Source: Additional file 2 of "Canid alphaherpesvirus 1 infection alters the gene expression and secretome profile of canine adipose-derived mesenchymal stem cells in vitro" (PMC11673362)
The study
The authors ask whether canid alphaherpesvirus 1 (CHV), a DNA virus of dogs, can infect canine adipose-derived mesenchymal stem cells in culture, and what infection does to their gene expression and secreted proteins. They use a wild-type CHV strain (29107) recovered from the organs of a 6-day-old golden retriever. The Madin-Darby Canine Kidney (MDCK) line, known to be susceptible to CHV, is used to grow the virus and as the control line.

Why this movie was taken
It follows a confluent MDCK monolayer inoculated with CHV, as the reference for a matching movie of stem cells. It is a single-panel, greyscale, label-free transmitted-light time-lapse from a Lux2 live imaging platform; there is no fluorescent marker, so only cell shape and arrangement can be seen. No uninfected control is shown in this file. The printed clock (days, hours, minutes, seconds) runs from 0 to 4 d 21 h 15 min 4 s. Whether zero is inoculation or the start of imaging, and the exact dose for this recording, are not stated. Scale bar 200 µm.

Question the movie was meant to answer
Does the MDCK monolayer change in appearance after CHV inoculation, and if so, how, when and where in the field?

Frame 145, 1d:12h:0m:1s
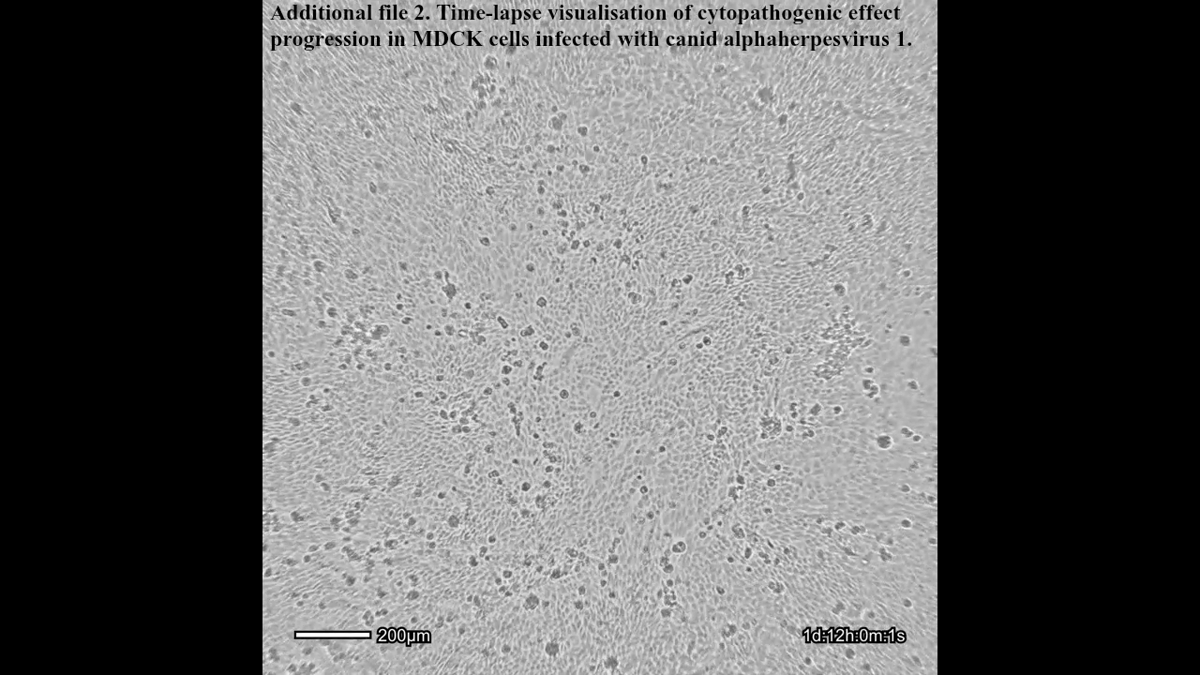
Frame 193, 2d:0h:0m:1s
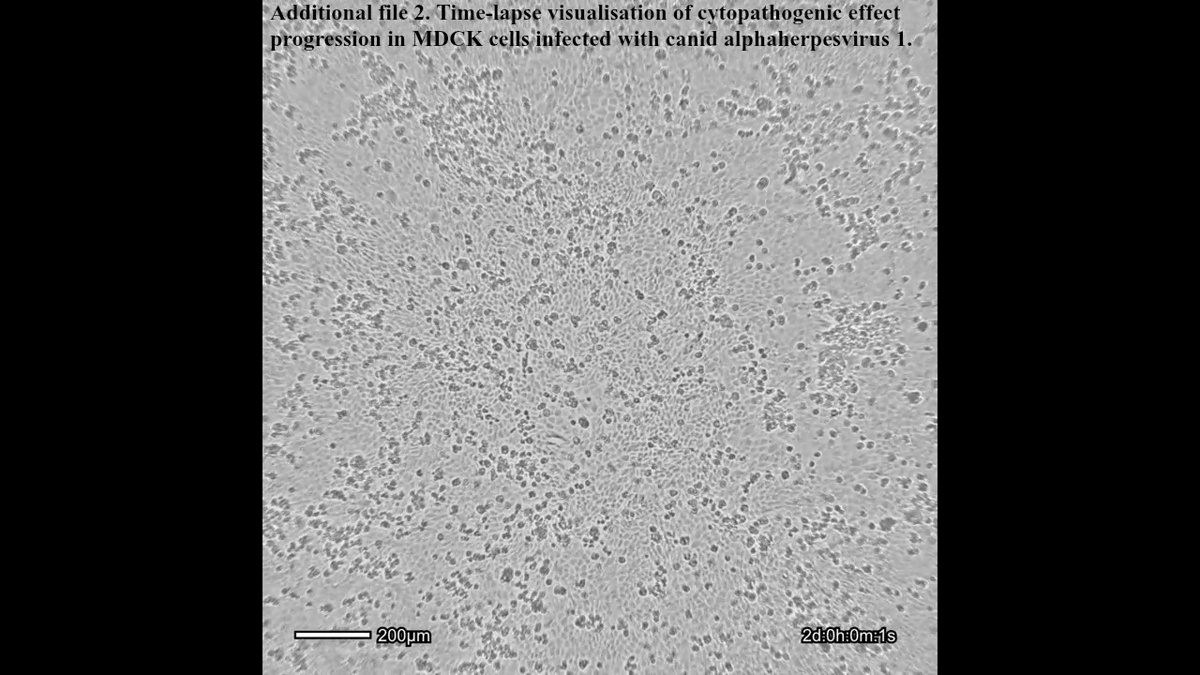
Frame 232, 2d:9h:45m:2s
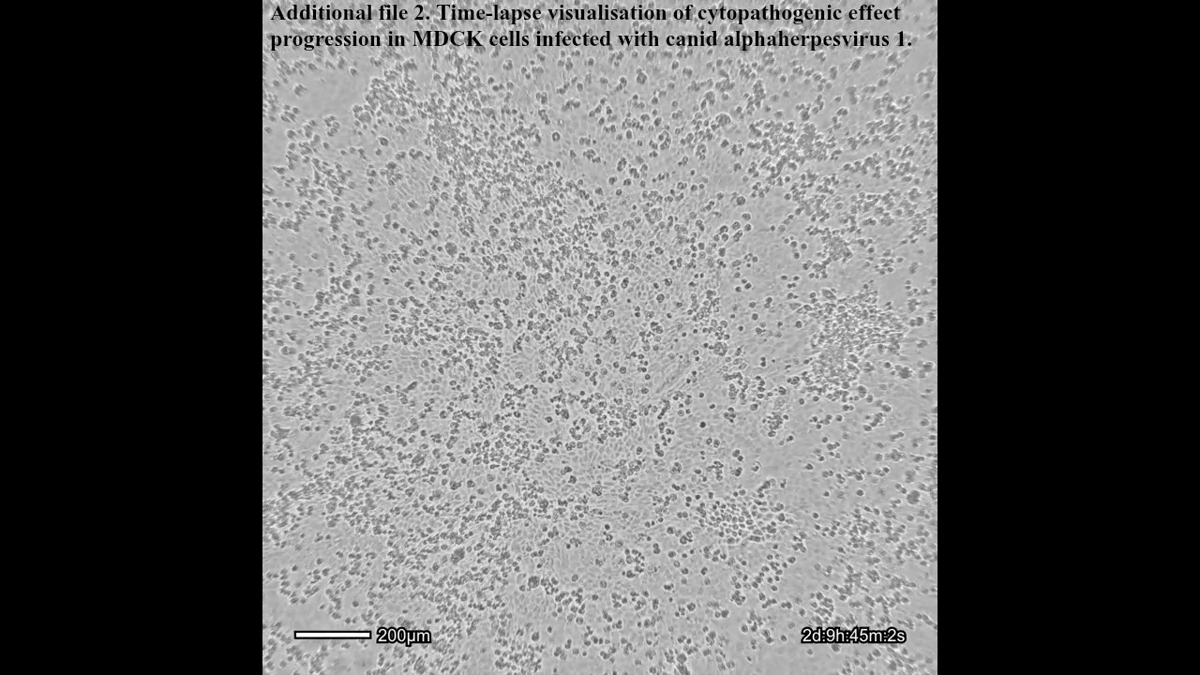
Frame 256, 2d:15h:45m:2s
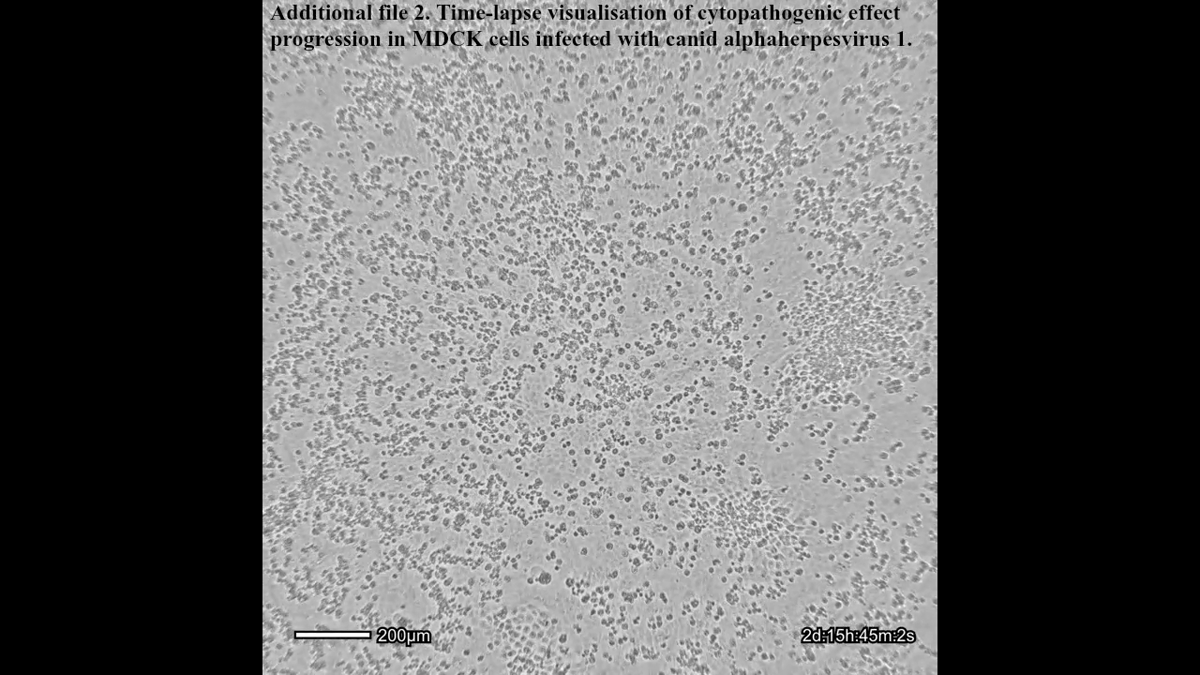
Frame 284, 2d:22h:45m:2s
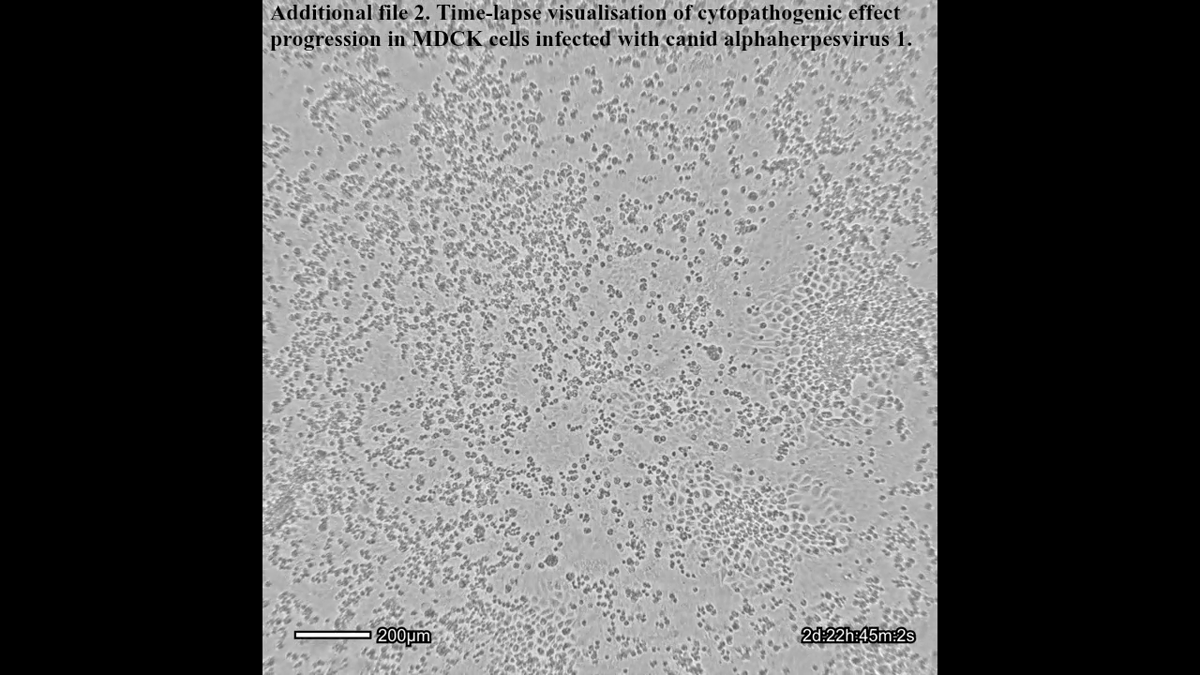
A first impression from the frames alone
Two different modes of rounding, separated by a plateau: scattered single cells without gaps, then contiguous swelling and rounding in place. Seen: from about frame 121 to 215, single cells round among intact polygons and no lasting gap opens. Numbers then change little. From about frame 269, neighbouring flat cells turn plump with bright borders, round together as a zone, and the zone tears. Established: overcrowded MDCK sheets extrude live cells apically until density falls, and alphaherpesviruses make cells round. Inference: the first wave may be partly extrusion from a sheet compressed about threefold on day 1, with rounded cells resting on or tethered to a still continuous layer. The contiguous second wave may be the true lytic spread. This would change the time at which cytopathic effect is scored. A first infected cohort followed by delayed infection of spread survivors is the main alternative.

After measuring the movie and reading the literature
Two overlapping modes of rounding in infected sheet
In one film of dog kidney cells given dog herpesvirus, about a thousand cells round up across the field, the count then levels off for about 16 hours, and at two sites a thin sheet hidden between the rounded cells later thickens, rounds as a block and tears.

The tests that would decide the cause, an uninfected MDCK sheet, z-stacks and viral staining, are not in these files. What follows is one field of one film.

A herpesvirus effect is usually described as one process: cells round, clump and leave holes. Here rounding comes in two overlapping modes. From about 30 to 53 h cells round across a dense sheet while polygons stay visible between them. Detected round bodies rise from 410 at frame 117 to 1281 at frame 213, then stay at 1307-1374 from frame 221 to 285, a 16 h plateau. A cruder detector, which missed most rounded cells, fell over this period, so gain balancing loss is possible. Nor are the first cells simply scattered: dense bands are visible by frame 188.

At two sites, smooth ground between rounded cells then becomes a contiguous field of plump polygons and tears: lower right at frames 277-309, lower left about a day later. The simplest reading is a thin living sheet that had been there all along, with rounded cells resting on it. Height is inferred, and single cells were not tracked; only 14-30% of bodies match in place after 1 h, against 2-6% in a shifted control.

The first reader's timing needs correcting. The side patch is visible by frame 121-148 and contiguous by frame 200-215, so the contiguous mode does not begin at frame 269. The second rise in count is largest around the patches (291 to 411) and absent at upper right (177 to 178), but bright borders increase in all four boxes, so it is not purely regional.

Why the first cells left is open. Crowding is plausible: sampled density nearly tripled by frame 133-173, and denser tiles gained slightly more rounded cells. But density had not fallen at frames 205-217, when the wave was over. The later, lower values used a wider filter, and imply far more lost cells than were counted as rounded. Infection can itself trigger extrusion while the barrier stays shut, as for rhinovirus and measles, and the rise starts near the paper's first CPE.

The stem-cell film shows focal rounding with gaps and no such wave, but it is another cell type.

The paper reports rounding that increases 'progressively', then clusters and blank spaces; its Fig. 2A has five stills. Nearest in print is two-wave extrusion in rhinovirus infection. New is only the sequence for this virus in this line. First test: the uninfected wells the authors kept for each passage.

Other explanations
1. An infected first cohort rounds or is extruded, then survivors are infected later: about 0.45. For: the rise starts near the paper's first CPE at about 30 h; infection can cause extrusion with the barrier closed; a plateau then a second rise fits a second cycle. Against: only weak points. Two early patches were noticed, but patches were not counted systematically and upper-field clusters may be others, so 'few foci' cannot carry weight. Infection and crowding may also act together.

2. Rounded cells within the layer, neighbours spreading to fill: about 0.15. Against: at two sites polygons appear among rounded cells. For: no z information, and individual cells were not tracked.

3. Loose or floating cells settling from elsewhere: about 0.1. Only 14-30% of bodies match within 2 px after 1 h, against 2-6% for a shifted control. Most therefore move or are detected differently, so persistence of individual first-wave cells is not shown.

4. Focus or processing change as the whole cause: about 0.03. The polygons are resolved and gaps follow. A contribution to the shared bright-border rise in 4 of 4 boxes is not excluded.

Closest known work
Nearest: PMC13614396 (passages opened). Rhinovirus in human bronchial epithelium causes two waves of extrusion that keep the barrier. Same: two waves, infected epithelium. Differs: both waves are extrusion, within 24 h, with infected cells stained; here the second mode is rounding within the sheet that tears it, over days, with no stain.

PMC11998495 (passages opened): measles; single cells shed before infected clusters form, without barrier loss. Same order; other virus and cells, infected cells identified.

PMC12571905 (passages opened): crowding selects live MDCKII cells for extrusion; no virus.

PMC9230387 (passages opened): CHV-1 infects polarized MDCK better from the basolateral side; yield at 24 h, no time-lapse.

PMC8310316 and PMC6249643 (search results only, not opened): live imaging of CPE.

Left as new: only the sequence for CHV in MDCK, rounding over the field, a count plateau, then contiguous rounding of a residual sheet, in one film.

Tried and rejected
First blob detector (LoG, sigma 3) missed most rounded cells (4 at f256) and showed a fall, not a plateau. Power-spectrum spacing ran out of clean patches after about f157. Hand-patch density changed filter width between epochs, so it is weak. Radial fronts: the side centre crossed threshold at scattered times (8 um at 31 h, 42 um at 90 h), and a control centre at the left crossed at most radii near 47-50 h, so only the lower patch is orderly (108 um at 64 h, 275 um at 76 h), and merging zones contribute. Clark-Evans is detector-limited. Low-texture area misses small gaps. The round-body count is invalid on stem cells: 336-659 in intact spindle sheets. Not done: tracking of single cells, systematic count of patches.

